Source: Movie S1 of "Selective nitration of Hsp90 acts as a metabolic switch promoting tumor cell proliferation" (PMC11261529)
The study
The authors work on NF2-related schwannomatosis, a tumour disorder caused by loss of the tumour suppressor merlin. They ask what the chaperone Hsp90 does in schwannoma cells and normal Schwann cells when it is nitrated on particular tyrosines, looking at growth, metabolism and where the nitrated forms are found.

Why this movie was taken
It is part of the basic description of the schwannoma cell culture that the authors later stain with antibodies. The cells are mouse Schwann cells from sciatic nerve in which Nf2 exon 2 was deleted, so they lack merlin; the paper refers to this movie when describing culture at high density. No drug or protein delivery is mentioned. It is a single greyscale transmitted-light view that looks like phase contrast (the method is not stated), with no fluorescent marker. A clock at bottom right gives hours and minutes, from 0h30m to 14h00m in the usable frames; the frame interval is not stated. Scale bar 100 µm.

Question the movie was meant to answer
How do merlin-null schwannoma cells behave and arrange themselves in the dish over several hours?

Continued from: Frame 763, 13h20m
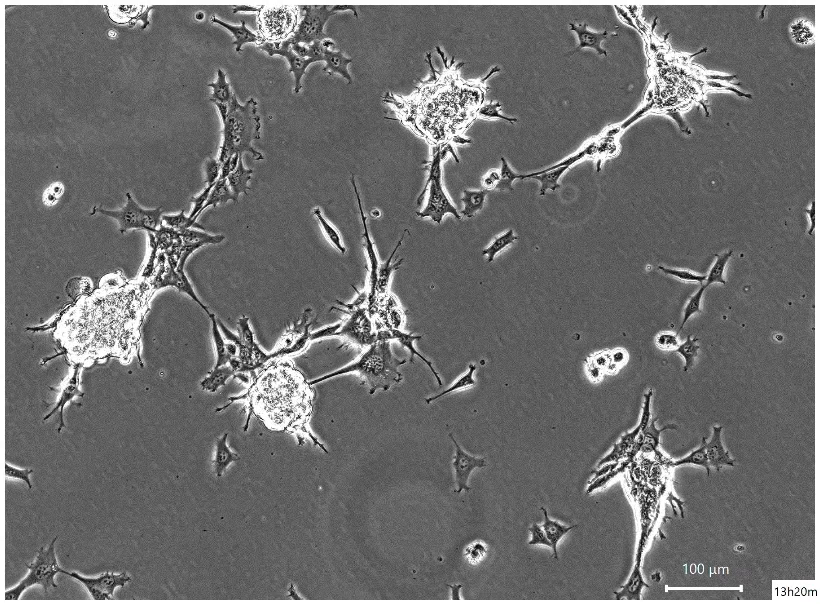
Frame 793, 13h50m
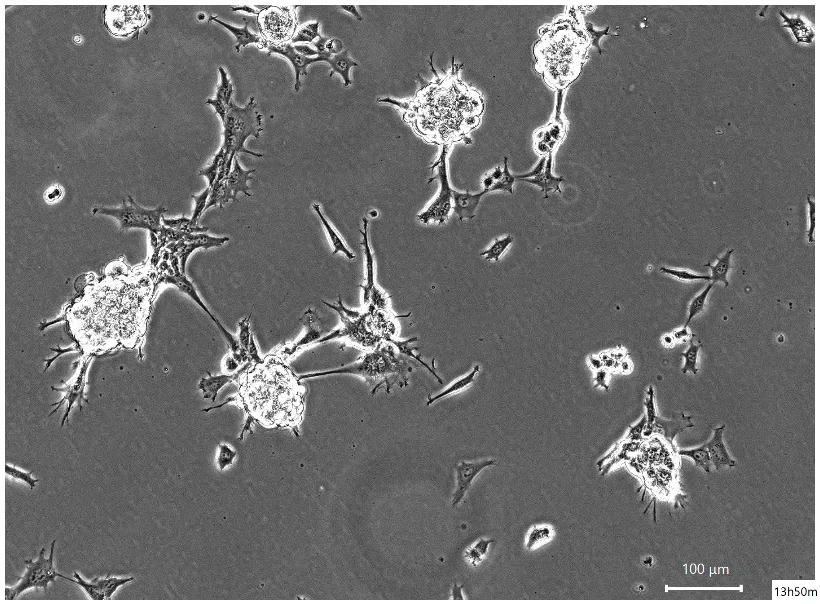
The merlin-null network now shows where it is weaker: substrate anchors give way while cell–cell links survive. The arc's gap closes first, its chain cells visibly joined to the left mound's extension by 13h30. The right upper mound, splayed toward its free side by spikes, then lets go between 13h30 and 13h40. It swings about 100 µm or more toward the left upper mound and rounds up, yet its cable and the newly closed arc stay intact and turn with it. Stored actomyosin tension probably drove this recoil once the spikes detached. The lower-right group also loses its tail by 13h30 and compacts, with fine projections on that side, probably retraction fibres or filopodia.

Inside the arc, the two-bodied cell resolves into two bodies at 13h30 that flatten by 13h50, supporting division within the chain. The rounded cell in the right-hand chain splits by 13h50, confirming mitosis. The lone irregular cell near the bottom respreads by 13h40, making death less likely. A stellate neighbour rounds up, its fate open.

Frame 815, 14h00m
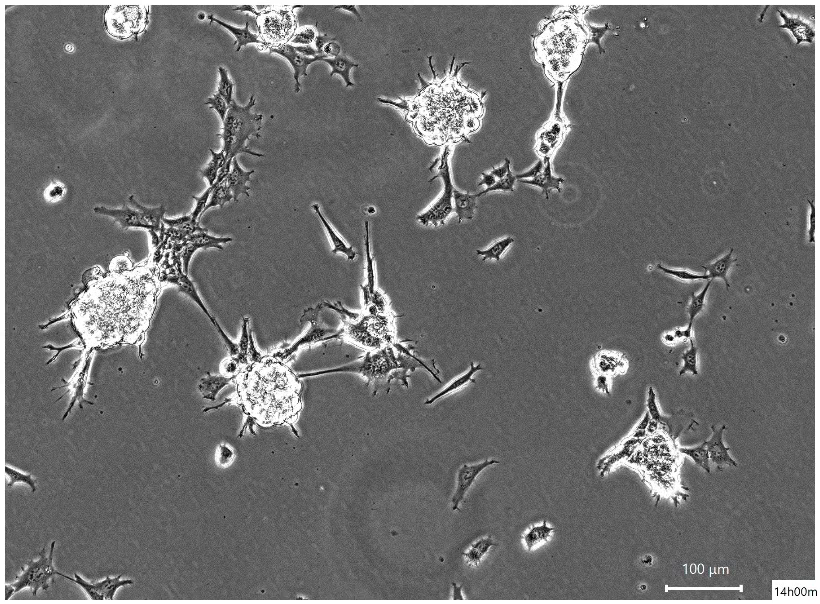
The merlin-null network holds its cables while several cells and mounds switch between contraction and protrusion. The arc between the upper mounds stays closed, and the recently divided cells within it become more spiky and spread, strengthening the case for division within the chain. The left upper mound lengthens a fan of spikes on its free side, probably actin-based protrusions that could give it new substrate anchors. The cell between the lower mound and star-shaped centre also curves an extension toward the centre, probably adding a second contact.

Elsewhere, the spindly cell stranded below the lower mound rounds up and the small isolated cluster compacts, while the smooth, rounded cell near the bottom regrows short spikes undivided, so its rounding was probably reversible contraction. Two cells in the top group look newly rounded, their fates open, and the isolated left cell still has no spread daughters. Over 14 hours the culture has not settled into a stable layer: its mounds and strands persist, but their links keep being remade.

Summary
Merlin-null Schwann cells divide, crawl and adhere to one another, and their contractile tension probably gathers them into mounds joined by cellular strands. At 0h30m they form flat islands and chains with a few thick mounds. Divisions add cells from the first two hours onward (two spread daughters by 1h40m). By 4h00m islands are joined by strands under tension, and links then repeatedly form, straighten and snap; a taut bridge parts by 5h00m. From about 5h30m mounds draw in their tails and round up. The arc between the upper mounds becomes a smooth cable by about 9h00m, loosens, breaks in steps between 10h20m and 10h50m, nearly re-forms, and is closed again by 13h30m. The two left mounds fuse by 11h00m. Cells and their halos cover about 34% of the field at first, about 37% at 3h30m and about 24% at 14h00m. By then compact, nearly spherical masses sit beside bare substrate, tied by a few cables. Actomyosin contraction and cell–cell adhesion outweighing substrate adhesion would explain this, but no molecule was imaged.

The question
The movie answers the descriptive question clearly for this field: the cells stay motile and proliferative, but gather into three-dimensional mounds and changing strands rather than an even monolayer. Comparing 0h30m, 6h20m, 9h20m and 14h00m shows the shift from flat islands to compact masses; 13h30m–13h40m shows a mound losing its substrate anchors while its cable holds. Mitoses at 0h50m, 1h40m and 6h30m show proliferation. The movie only partly explains the behaviour. Piling up is consistent with weak contact inhibition, but there is no merlin-expressing control, and density is high only locally. Substrate coating, plating clumps and cells crossing the field edge could also contribute, including to the fall in covered area.

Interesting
First, the culture exposes more substrate despite dividing, resembling tissue dewetting, in which cohesion and contraction beat spreading. Smooth muscle cells form three-dimensional clusters in a comparable way, and blebbistatin delays or blocks it (PMC10008632). I am confident of the compaction, moderately of the mechanism here. Blebbistatin or ROCK inhibition, N-cadherin blocking and stronger laminin coating, in cells with and without restored merlin, would test it.

Second, two broad flat cells with abnormal nuclei end in clusters of smaller bodies. The spiky two-nucleus cell draws in by 9h00m beside a rounding neighbour, and at least four spiky cells occupy the place by 10h00m. The larger cell, with a big lobed or double nucleus, contracts by 10h30m and resolves into several bodies by 11h50m. Both could be divisions, perhaps multipolar, after earlier cytokinesis failure; my confidence is moderate for the first and low for the second, because neighbours crowd them. Labelled histones, membranes and centrosomes would show whose daughters the bodies are.

Third, several cells round briefly and respread undivided, as at about 7h00m–7h30m. The clearest is the two-nucleus cell, which contracts near 1h10m, 3h40m and 4h50m and respreads each time with both nuclei. Reversible contraction or brief adhesion loss is likely, so rounded cells overcount mitoses. I am fairly sure the behaviour is real. A histone reporter with a RhoA sensor and a death dye would separate the causes.

